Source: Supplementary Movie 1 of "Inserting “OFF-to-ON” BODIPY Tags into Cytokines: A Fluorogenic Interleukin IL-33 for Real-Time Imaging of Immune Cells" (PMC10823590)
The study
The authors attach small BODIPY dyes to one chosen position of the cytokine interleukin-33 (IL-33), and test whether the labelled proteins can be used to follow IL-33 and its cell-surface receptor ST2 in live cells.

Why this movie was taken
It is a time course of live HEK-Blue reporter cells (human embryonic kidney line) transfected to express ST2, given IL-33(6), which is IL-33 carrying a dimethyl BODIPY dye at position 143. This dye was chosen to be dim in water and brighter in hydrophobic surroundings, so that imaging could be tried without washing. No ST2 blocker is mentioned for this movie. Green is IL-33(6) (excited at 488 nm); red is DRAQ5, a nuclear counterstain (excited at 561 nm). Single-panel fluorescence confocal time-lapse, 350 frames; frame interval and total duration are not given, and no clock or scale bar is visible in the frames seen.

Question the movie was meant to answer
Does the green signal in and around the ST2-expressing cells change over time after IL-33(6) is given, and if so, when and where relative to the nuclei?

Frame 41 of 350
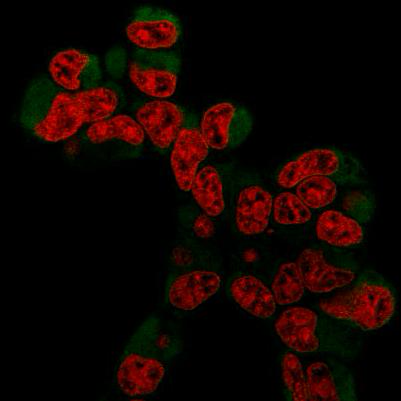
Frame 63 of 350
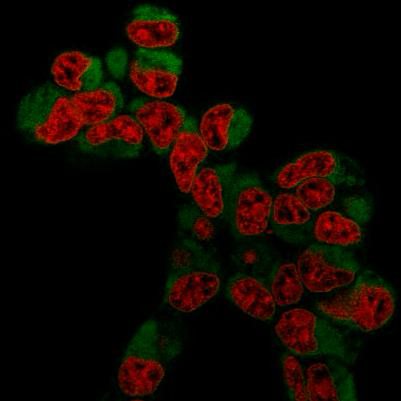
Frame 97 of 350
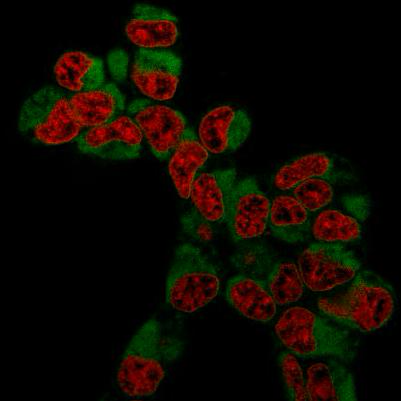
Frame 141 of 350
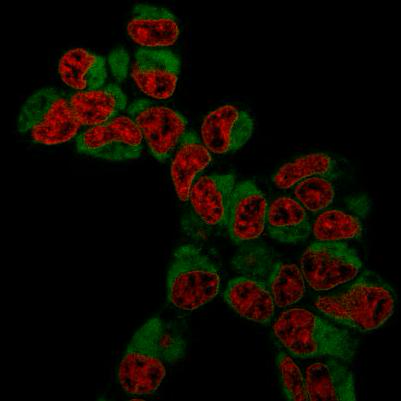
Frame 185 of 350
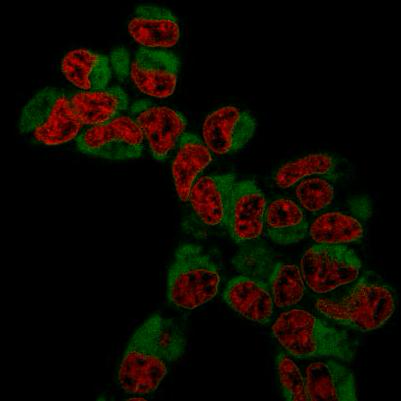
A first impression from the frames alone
IL-33(6) fills the cytoplasm diffusely with no visible surface or punctate stage. Seen: the signal first appears as broad cytoplasmic filling beside nuclei. Cell borders never become the brightest structure, no puncta build up, and the medium stays dark. Established: a cytokine bound to a surface receptor should outline cells, and endocytosis usually gives vesicles. Inference: the reported molecule may be a hydrophobic dye fragment, or loosely held dye, partitioning into internal membranes. Alternatives are vesicles too small to resolve, or a surface stage that is too dim because the dye brightens only inside cells. This matters because the rise could be mistaken for ST2 engagement.

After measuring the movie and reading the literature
Labelled IL-33 fills cytoplasm without bright rim or dots
In one movie of one field, the green signal from dye-tagged IL-33 fills the cell body within tens of seconds with no bright cell outline and no build-up of bright dots; whether this is dye lighting up internal membranes or receptor uptake too fine to resolve is untested, and the paper's receptor-block movie shows no rise at all.

A cytokine bound to a surface receptor should outline the cell and then appear in vesicles. The first reader saw neither and suspected dye entering internal membranes. The decisive tests of that cause (free dye, unlabelled competitor, cold, membrane markers, gels of washed cells) do not exist here, and the one relevant control came out against a receptor-independent dye: with ST2 blocked, green does not rise.

The observation mostly holds, in one movie. Cytoplasmic green is flat to frame 22, crosses threshold at 23, is half-maximal at 46 and peaks at 118. A focus jump at frame 11 probably marks the addition. The edge is dimmer than the core in 10 of 10 testable regions at frames 50-55, and pooled profiles never peak in the outermost pixel; a rim as bright as the cytoplasm would have shown, one below half would not. Spot density stays at 16-18 per 1000 pixels, with bright implanted spots mostly recovered and faint ones half the time.

Several measurements go the other way. The dark medium is clipped and says nothing. Filling is edge-first: a broad outer band in frames 22-24, and a core lag of about three frames in 10 of 10 regions. That fits diffusion inward and equally surface-first uptake. Texture rises slightly, though by a contaminated measure. A ring forms at nuclear edges, by a test with undocumented sample size.

The time base is uncertain: 0.86 s per frame by the supplement, about 1.5 s from Fig 5c. Half-filling takes some 20-35 s, fast for bulk endocytosis (established knowledge). Reticular staining with rings around nuclei in Fig 5b and S18, and a need for 300 nM to 1 uM when signalling levels off at 50-100 ng/mL, lean towards membrane labelling, which free hydrophobic BODIPY is known to do.

Against it stand the blocked movie, the dark HEK293 cells and partial Lysotracker overlap. The blocked movie shows no sign of the addition, so it cannot be checked, but neither can it be dismissed.

The paper plots the same time course and calls it ST2-mediated endosomal uptake. Two Fig 5b panels for different probes appear, by eye, to show the same cells.

Conclusion: no strong rim or spot stage is seen. The cause is undecided: membrane labelling 45%, unresolved ST2 uptake 35%, free dye alone 10%.

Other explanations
(a) ST2-mediated uptake into vesicles too small or dim to resolve, with a weak or brief surface stage: 35%. For: both ST2 controls, edge-first timing in 10 of 10 regions, outer band at frames 22-24, Lysotracker overlap. Against: speed, spread through the cytoplasm, micromolar dose. Rims below about 0.5x plateau or spots below about 0.5 contrast would be missed. The paper reports about fourfold turn-on of IL-33(6) on ST2 (text returned with), which should brighten a surface stage.
(b) Free dye only, carried over from coupling: 10%. For: hydrophobic BODIPY binds cells rapidly; cell-free product cleaned on a 7K desalting column; I did not find how the scaled-up protein was cleaned. Against: both ST2 controls.
(c) Imaging or display artefact: under 5%. Focus recovered ten frames before onset; the rise is 27-fold and smooth.
(d) HpBARI movie not a matched control (addition not visible, different field, blocker or its buffer binding dye): cannot be excluded, and it would strengthen (b). Reporter activity keeps roughly 25% at 10 ug/mL blocker (Fig 5a) while imaging loses all at 1 ug/mL (Fig 5d), with more ligand in imaging.

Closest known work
Nearest opened: PMC10823590 (source): same movie, same cytoplasmic pattern, read as ST2 endocytosis. PMC10790353 (passages opened): a hydrophobic tetramethyl-BODIPY rapidly and non-specifically binds cells, attributed to membrane structures; free dye, no IL-33, no receptor dependence. Abstract or opening only: PMC3913624 (labels interact with lipid bilayers, misleading signals; model membranes), PMC5910404 (fluorophore alters a cell-penetrating peptide's membrane interaction), PMC12261228 (BODIPY-colchicine and intracellular membranes), PMC11111460 (Rab37 and ST2L surface trafficking). Searches on IL-33/ST2 uptake surfaced no other live imaging of labelled IL-33. What is left as new: only the measurement that this movie lacks a strong rim and spot build-up and fills edge-first; the mechanism is not shown.

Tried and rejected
Medium brightness as evidence: clipped to zero. Rim profiles with a changing outline: confounded by mask and baseline, replaced by fixed-outline, baseline-subtracted profiles. Pooled edge-core lag of about 11 frames: inflated by mixing regions and drift; within-region lag about 3 frames. High-pass texture rise 0.14 to 0.19: goes against 'no puncta', but includes cell edges and rising relative noise; the strict interior spot count is flat. Bright nuclear-edge lines before addition: compression crosstalk, also in Movie 2. The ring test printed a count of zero because of its distance definition and gave no value at the edge pixel itself; its sample size is unknown and it is weak evidence. Late fall in green: bleaching, focus and loss cannot be separated. Rim tests were pooled; no early per-region rim test was done.

